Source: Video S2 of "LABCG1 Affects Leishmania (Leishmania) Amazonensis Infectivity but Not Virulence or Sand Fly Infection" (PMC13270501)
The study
The authors use CRISPR-Cas9 to knock out the ABC transporter gene LABCG1 in the PH8 strain of Leishmania (Leishmania) amazonensis. They compare wild type (WT), the Cas9-expressing parental line (Cas9), the knockout (KO) and an add-back line (AB) in culture, macrophages, mice and the sand fly vector.

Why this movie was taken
Lutzomyia longipalpis females were fed through a chick membrane on rabbit blood containing promastigotes (5 × 10^6/mL) of one line. On day 7 their midguts were dissected in PBS, and intact ones were filmed. This is a single-panel phase contrast view at 400×, described as anterior midgut; no fluorescent marker is described. Which line is shown is not stated; if the videos follow the figure order (WT, Cas9, KO, AB) it would be Cas9, but this is unsure. No clock is printed and the frame interval is not given; the scale bar reads 200 pixel, with no micrometre value.

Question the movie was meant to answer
What does the infection in the anterior midgut look like with this parasite line, and are the parasites alive and moving?

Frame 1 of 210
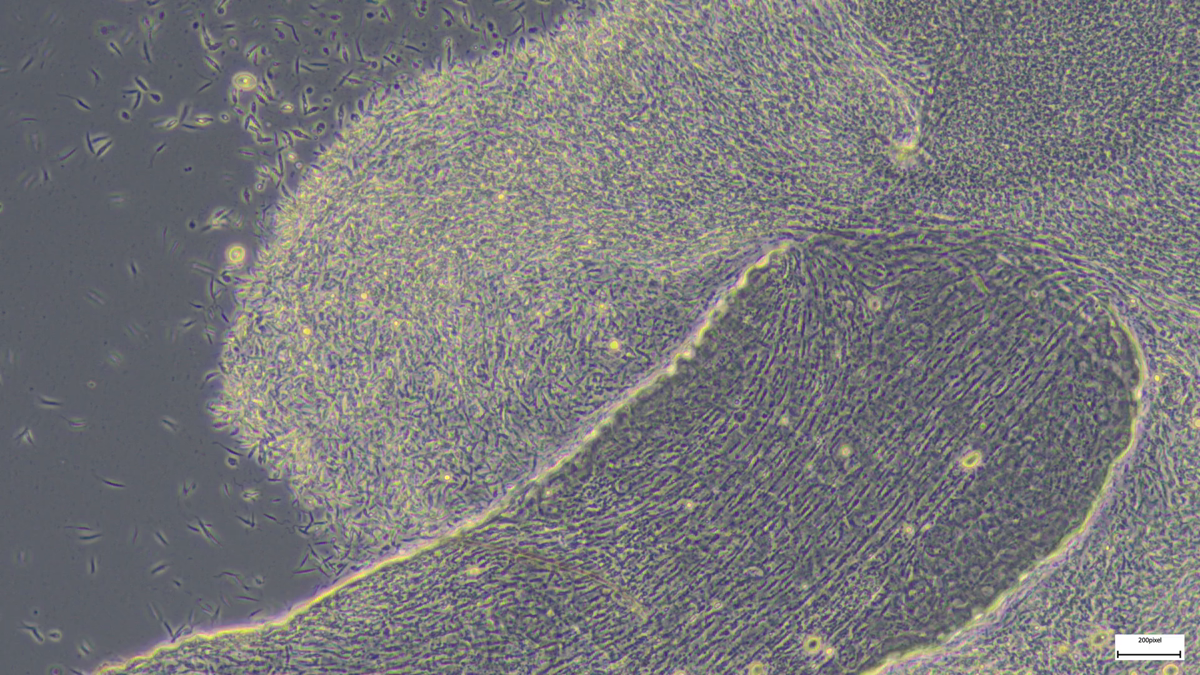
Leishmania promastigotes live in the sand fly gut as slender cells, each pulled along by a single anterior flagellum. In other work, after the blood meal is digested, they escape the peritrophic matrix, multiply, attach to the epithelium and move forward toward the stomodeal valve. There they pack the gut in a gel of secreted proteophosphoglycan, and some become infective metacyclics. L. amazonensis follows this forward route. The experiment asks whether the parasite line shown, possibly the Cas9 parent, can establish this late infection and stay motile without, or with, LABCG1, a transporter of a family often linked to lipid movement.

By day 7 this infection is very heavy. Thousands of spindle-shaped cells crowd into a continuous mass, and a refractile border, probably the gut wall or a fold of it, encloses a lobe where the fine texture runs in parallel streams. That alignment may be packed parasites lying side by side, though wall texture could contribute. Beside it, a dense lobe has a frayed edge with no visible wall, so parasites probably have spilled from an opening in the tissue, still held together by crowding or gel. Single elongated cells, with a few rounder ones, lie free in the PBS nearby. One still frame cannot show whether they are swimming.

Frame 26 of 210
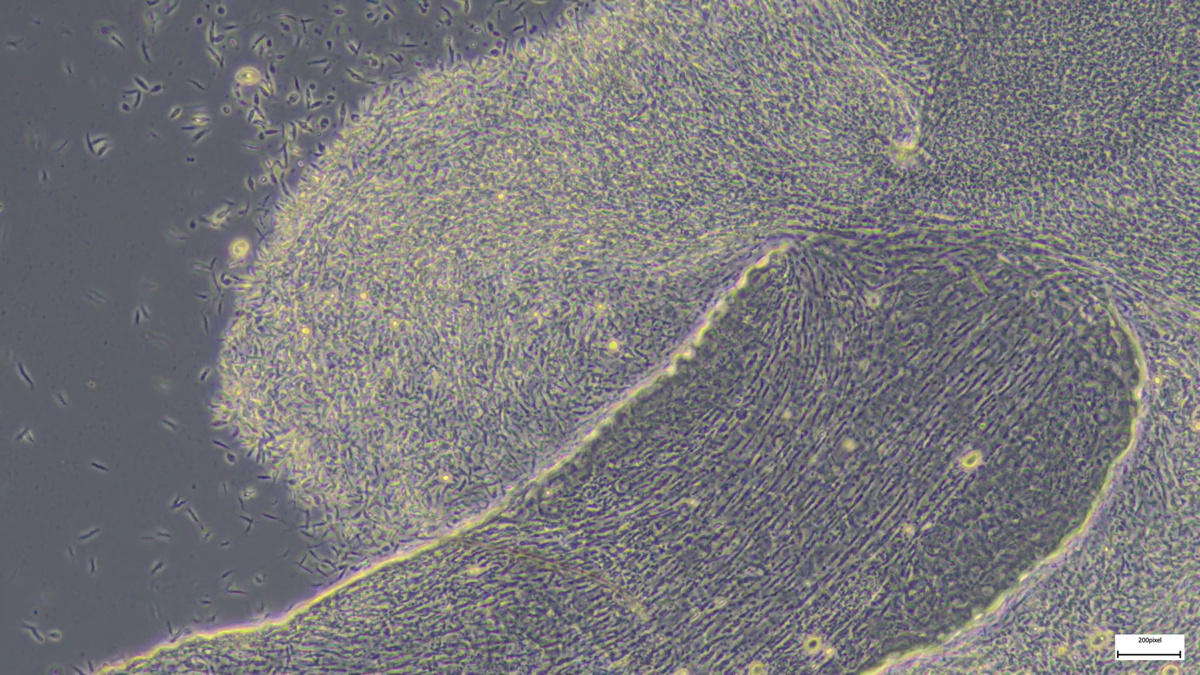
At least some parasites in the PBS are alive and swimming. One slender promastigote swims almost straight along the gap beside the mass, while a second comes away from the neighbourhood of the frayed edge and curves across in front of it. By the end they are about half a body length apart on different headings, and the rounded bodies creep a short way roughly opposite to the first cell. A single current would not carry them so differently, so flagellar beating is the likely cause, although most flagella are not resolved. Other free cells barely shift, including small clusters joined at one end. These may be rosettes, or cells stuck to each other or to the glass.

The packed parasites are moving too, but as a slow material rather than as swimmers. Inside the lobe the aligned cells and the small refractile bodies among them slide along the streams toward the end of the wall, by about a third of a body length, and the spilled mass creeps away from that point toward its free edge by even less. The wall itself and the layer against it, perhaps gut epithelium, do not move. So lumen contents are probably still leaving through an opening, without a visible gut contraction. Whether the parasites deep inside are beating remains unclear.

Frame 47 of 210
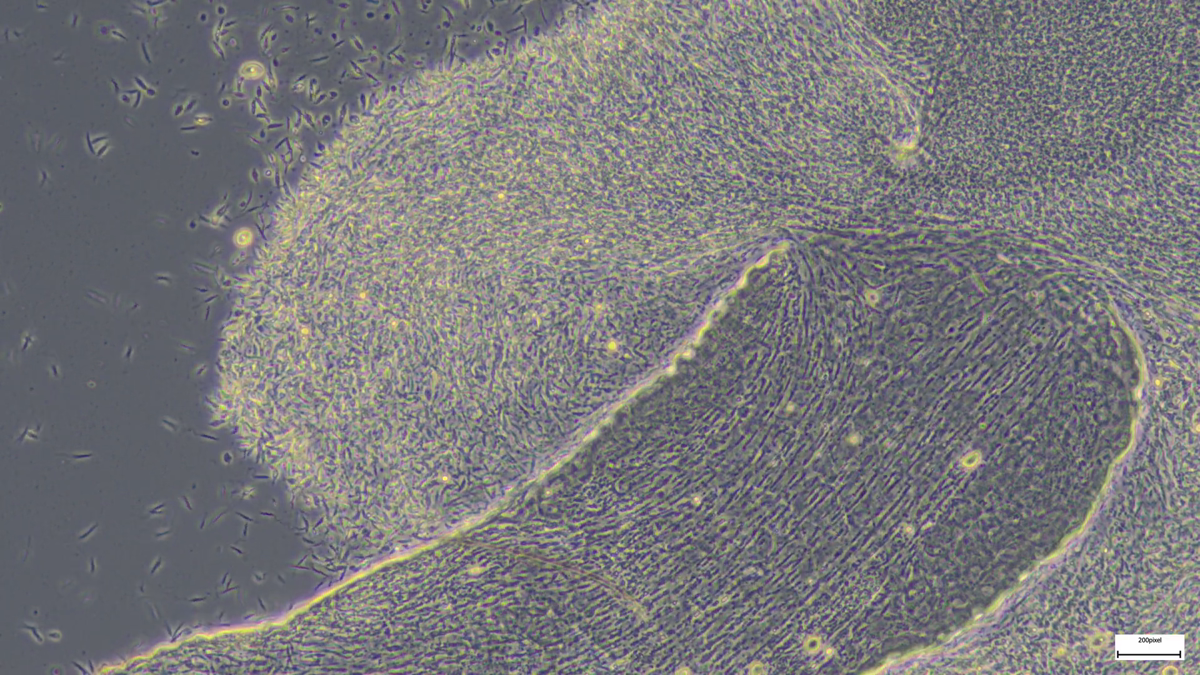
The free promastigotes give stronger evidence of swimming in this interval. The cell that curved across near the edge goes on turning clockwise in the view: it runs up beside the mass, then bends back toward it, and its long axis swings through about a right angle with its course. In open PBS another promastigote advances away from the mass with a thin flagellum visible at its leading end, the arrangement expected of a cell pulled by its anterior flagellum. Beside the compact, bright promastigote, one slender cell stays tethered and swivels while a stouter one passes round it. Paired and clustered cells farther out hold position, probably anchored to the glass.

Two other slow movements go on at the same time. The rounded bodies and the loose cells beside the frayed edge drift together along it, probably in local fluid. Within the lobe, aligned parasites and refractile bodies keep sliding toward the end of the wall, while the spilled mass between these two places creeps toward its free edge. The directions differ from place to place, so one PBS current cannot explain them all. Slow extrusion of packed lumen contents fits the lobe and mass better. The wall does not contract.

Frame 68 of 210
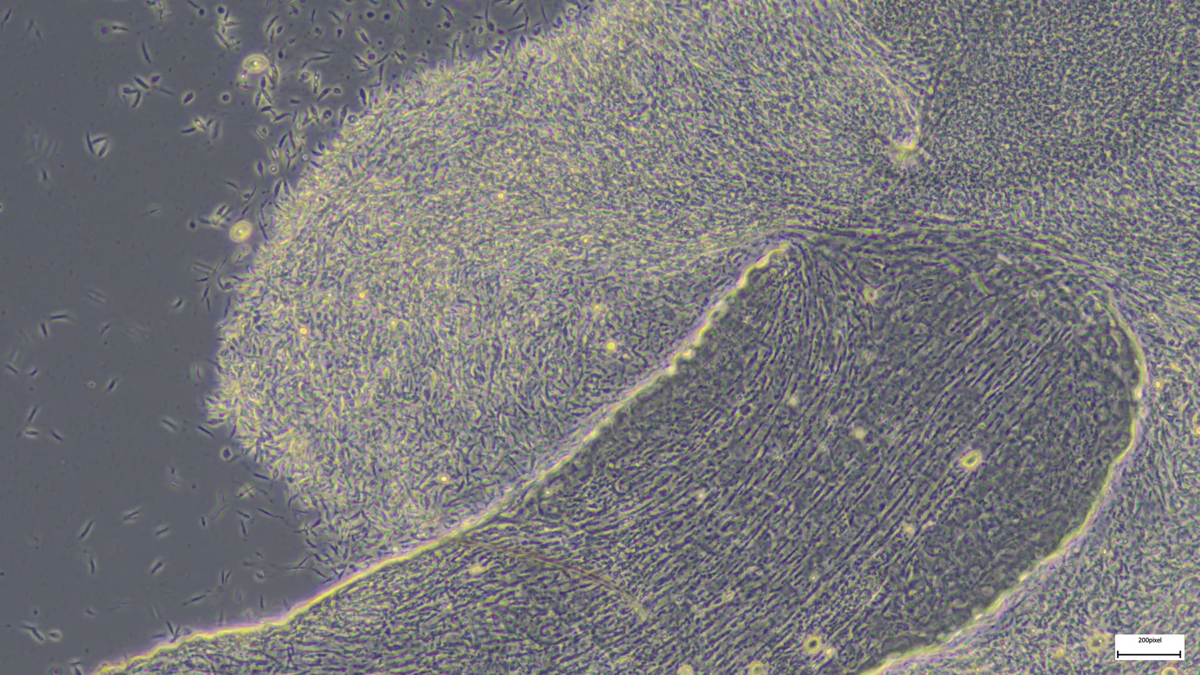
Free promastigotes swim in closed curves, so their own propulsion now explains the movement better than drift. The cell followed near the edge turns down past the frayed border and heads outward again, completing a clockwise loop of roughly two body lengths across since the start. A blurred, anchored pair close beside its path does not move at all. Just outside the mass, a stout slender cell circles the compact, bright promastigote from one flank over to the other at nearly constant distance, while a second slender cell stays tethered at its side and only swivels. This group therefore looks splayed and changes shape without being a single turning rosette. In other work, small asymmetries in cell shape give Leishmania helical swimming paths (PMC8238501); a similar asymmetry might bend a cell into circles here, probably near the glass.

The two large rounded bodies continue their creep along the edge at similar speed. One goes from circular to oval, probably by tipping in the flow. Their identity is unknown, perhaps detached gut cells.

The lobe contents keep sliding toward the end of the wall, by about a third of a body length, and the mass creeps outward more slowly with its cells keeping their neighbours. The wall shows no contraction, so slow extrusion of a cohesive material still fits.

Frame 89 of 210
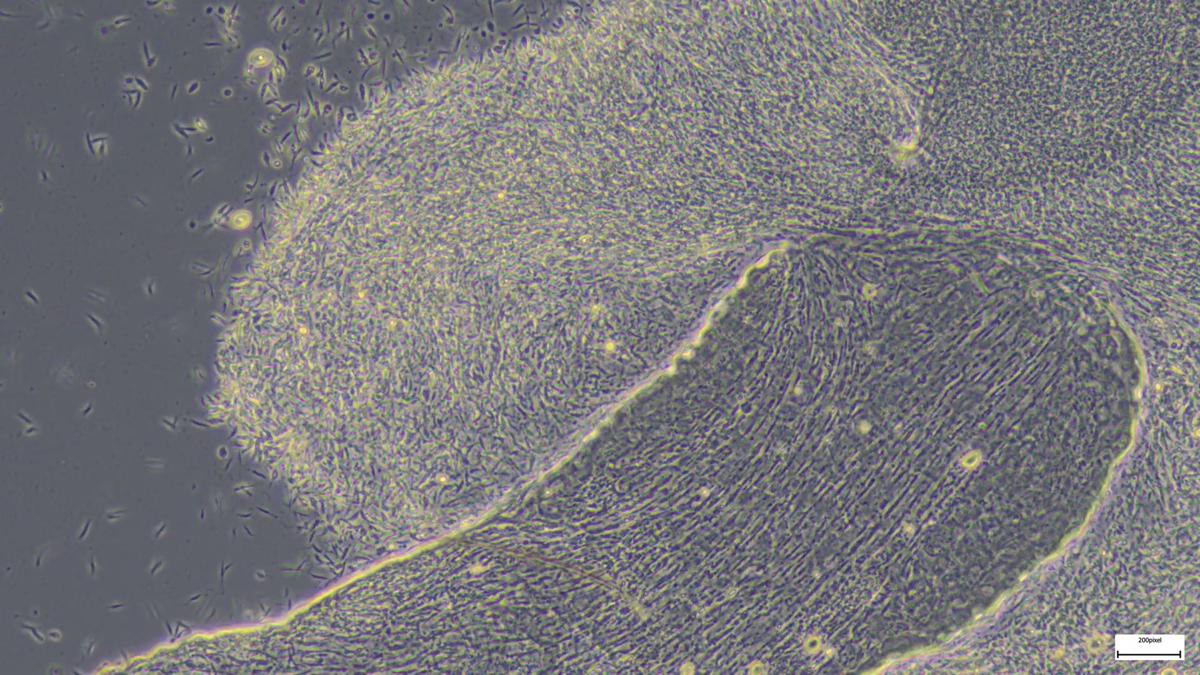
Two neighbouring promastigotes now part on opposite curves, which is hard to explain by flow. In open PBS, about a body length apart, one longer cell bends clockwise while the shorter one bends anticlockwise, and the gap widens steadily. A local eddy would turn both the same way, so each is probably pulled along its own path by its flagellum. In other work, Leishmania swimming tracks likewise show no preferred handedness (PMC8238501).

The cell that circles near the frayed edge begins another lap. It heads outward from the edge, largely across the drift of the two rounded bodies, then turns at the far side of its loop. Beside the mass, the stout cell swings under the compact, bright promastigote while its tethered neighbour stays attached. A joined group farther out holds its form, probably stuck to the glass.

The rounded bodies and the loose cells around them keep creeping along the edge. Inside the lobe, aligned parasites and refractile bodies still slide toward the end of the wall, and the spilled mass creeps away from it without a break in its texture. The wall stays still. This continues to fit packed, cohesive contents being squeezed out slowly, but does not show how active the inner cells are.

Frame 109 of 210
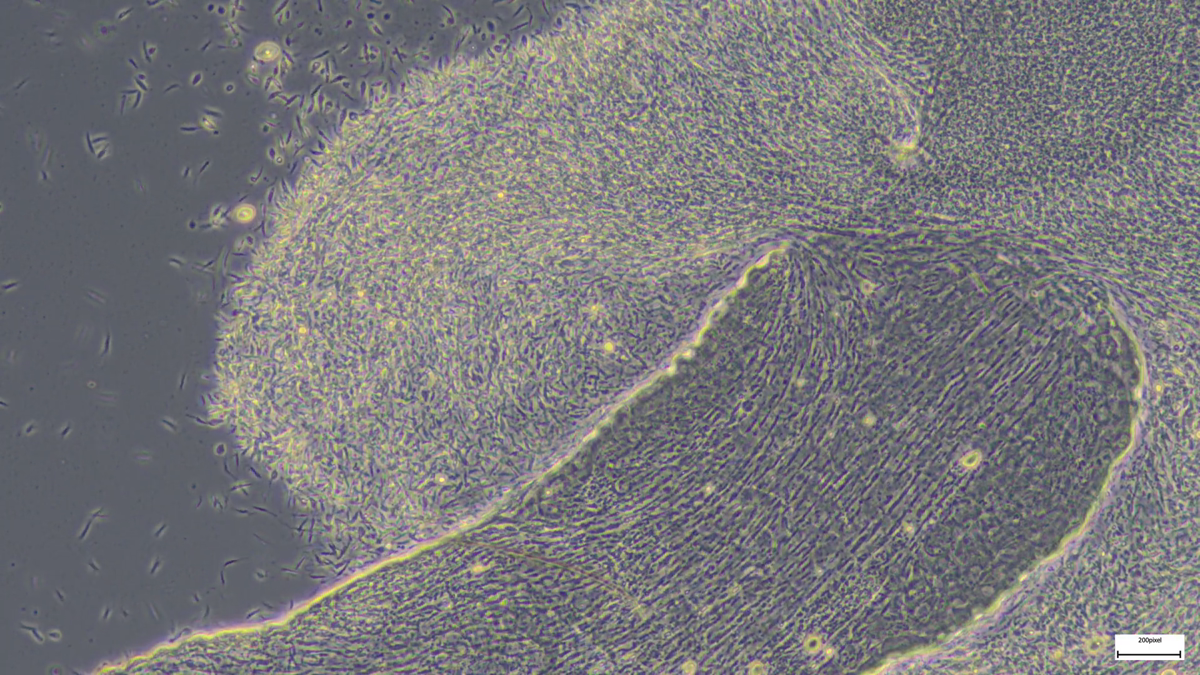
The promastigote circling near the frayed edge keeps swimming on its loop. It first moves parallel to the edge, then swings its long axis and curves back toward the mass, repeating the leg it took one lap before. It keeps a fairly steady pace and covers several times the distance of the nearby rounded body, while an anchored pair close by stays motionless. Such a repeatable turn beside a still neighbour fits steady flagellar pulling better than an eddy, although this cell's flagellum is not resolved.

Beside the mass, the stout cell carries on round the compact, bright promastigote, now passing over it, and the tethered cell at its side swivels. A free pair nearby also changes angle. A joined group farther out barely changes, as expected if some cells swim while others are stuck.

Both rounded bodies creep along the edge, and the refractile bodies within the lobe slide toward the end of the wall together with the aligned parasites around them. The spilled mass moves slowly outward as a sheet. These movements point in different directions, so they are probably separate: drift of loose material in PBS, and slow extrusion of lumen contents. The wall does not contract, and the beating of deeper parasites remains unresolved.

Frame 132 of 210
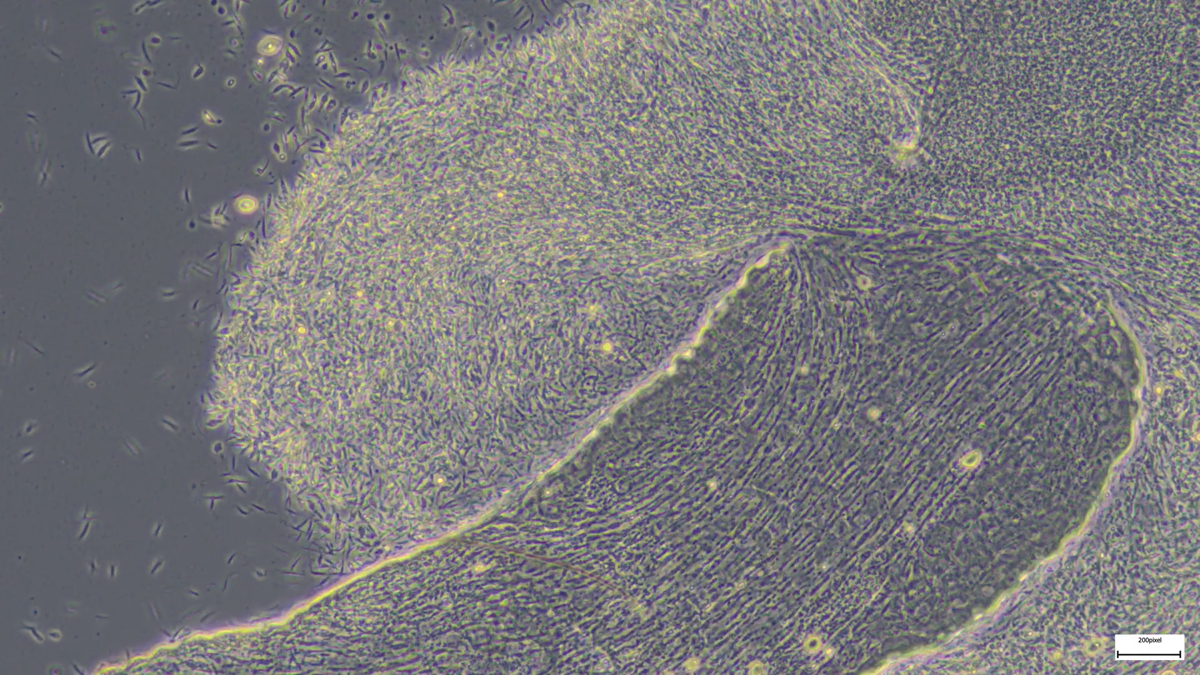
The promastigote near the frayed edge completes a second lap. It continues toward the mass, turns to run along the edge against the creep of the neighbouring rounded body, then heads outward again, and its long axis swings with its course. A longer cell in open PBS swims a much wider clockwise curve at a similar pace. Two loops of such different width, with still cells between them, fit individual flagellar steering better than one recirculating flow.

The free pair beside the compact, bright promastigote comes apart. One cell moves toward that group and ends close to it, while its partner shifts the other way, toward a rounded body. Divergence over so short a distance favours independent beating by loosely associated cells. The stout cell has meanwhile gone round the compact one again and lies beside the tethered cell. A joined group farther out holds its form.

The packed contents keep moving as a material. Aligned parasites in the lobe slide toward the end of the wall, and the part of the spilled mass just beyond it now creeps outward somewhat faster than at the start. The wall stays still, so the opening is probably passing cohesive contents slowly, without showing whether the inner parasites beat.

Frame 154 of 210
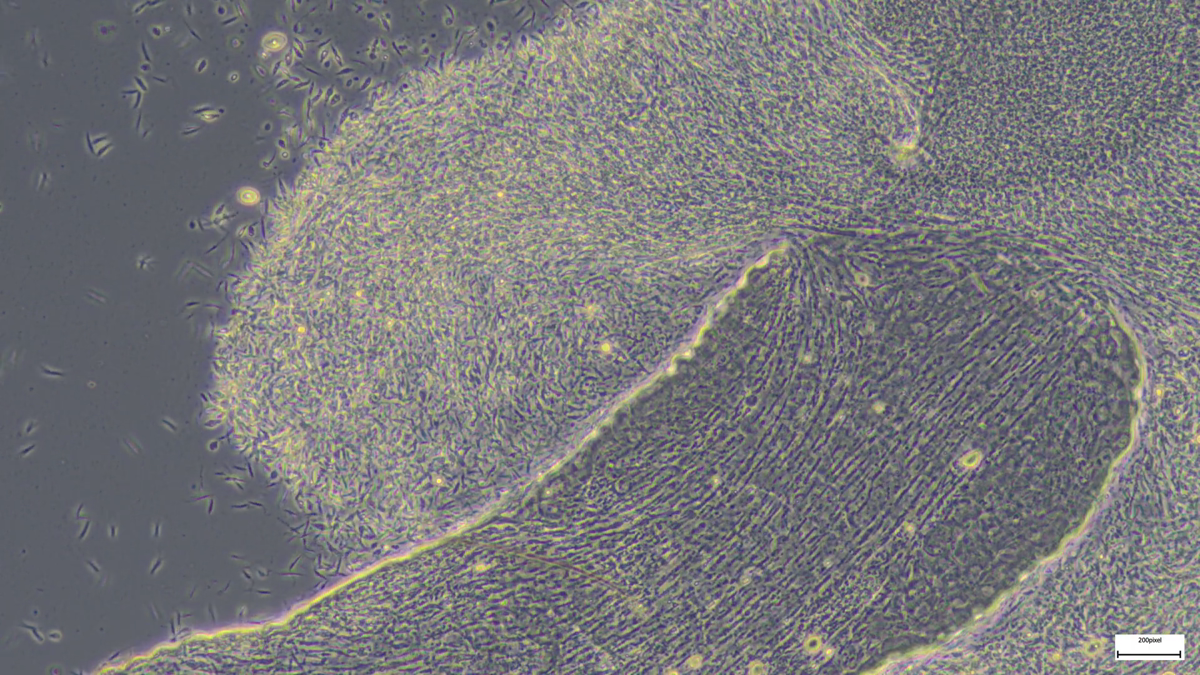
Two swimming promastigotes meet near the frayed edge. The cell that has been circling there heads outward and curls round, while a second, at first fainter and probably out of the focal plane, approaches from open PBS. They are clearly separate before they meet. Their bodies then cross at a wide angle and overlap, giving a small splayed figure at the end of the interval. So this is an encounter between two swimmers, not one dividing cell, and the frames do not show whether they touch or pass at slightly different depths.

The stout cell circling the compact, bright promastigote passes from below it, round the outer side, to lie along its upper flank, while the tethered slender cell keeps its place and swivels. The compact cell is therefore flanked by two promastigotes, only one of which travels. A brief side-by-side position does not show rosette formation.

The rounded bodies continue their slow drift along the edge. In the lobe the streams keep sliding toward the end of the wall, and refractile bodies nearer that point travel faster than those farther back, as material would when it converges on a narrow outlet. The mass beyond creeps outward, the wall stays still, and the motility of the inner parasites remains unresolved.

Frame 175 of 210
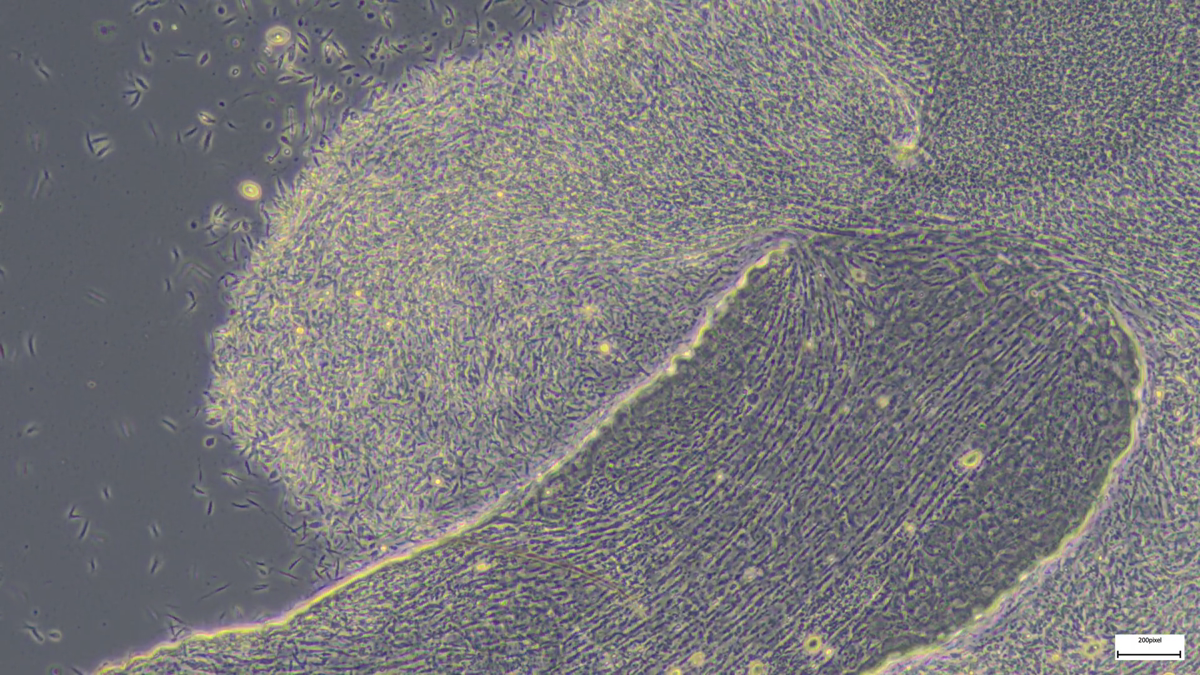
The two promastigotes that met near the edge disentangle and swim on separately. They first lie crossed, then one leads outward and over the top of the loop while the other follows on a tighter course, and by the end both run along the frayed edge about a body length or more apart. They were distinct cells before they crossed, so this is parting after an encounter, not the end of cell division. Each keeps turning clockwise in the view, as the circling cell did before, so the meeting hardly changed the way it swims.

The stout cell slides across the compact, bright promastigote and swings out below it. For a while it and the tethered slender cell both trail from the same side. Only the stout cell has moved round; the other stays attached at one place, swivelling. Near the mass, two cells meeting end to end pivot and bend at their meeting point almost in place. A joined group farther out barely changes.

The rounded bodies creep more slowly than before, while the lobe contents keep sliding toward the end of the wall and the mass just beyond it creeps outward at least as fast. These opposite trends again argue against one shared current. The wall keeps its shape, and inner parasite activity is still unresolved.

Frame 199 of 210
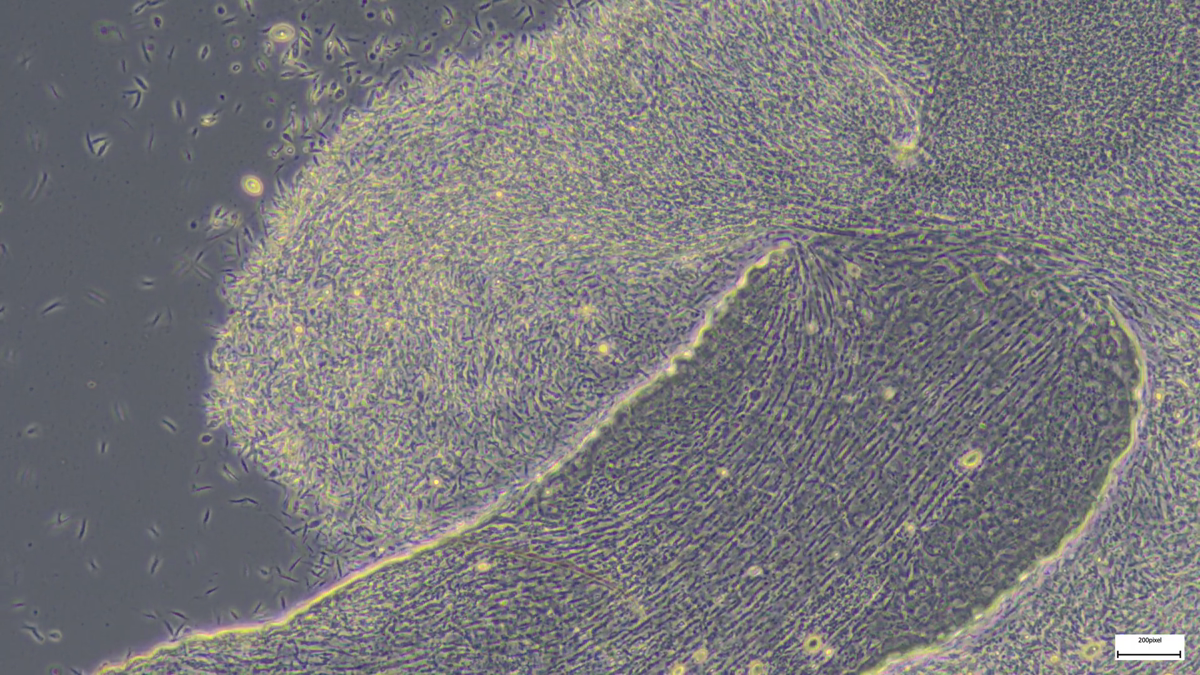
The stout promastigote leaves the tethered one behind as it circles on round the compact, bright cell. It passes below, crosses in front of the tethered cell and moves out along the far flank, so a gap opens between the two and they point different ways. The compact cell stays almost in place, and the tethered slender cell remains beside it. One member of this group therefore swims while another is stuck, and there is no sign of a rosette coming apart.

The two promastigotes that parted after their encounter stay separate. One turns round the inner end of its loop and heads outward again, its long axis swinging with its course. The other continues along the edge on a straighter path. Each has its own curvature, which fits swimming by separate flagella better than a common eddy.

The rounded bodies now creep only slightly, yet the lobe contents move on. A refractile body close to the end of the wall advances almost a body length, faster than earlier, and the mass just beyond flows outward at nearly twice its starting rate. The wall does not contract and the packed cells keep their neighbours, so slow extrusion of a cohesive mass still fits. Whether the packed cells beat remains unknown.

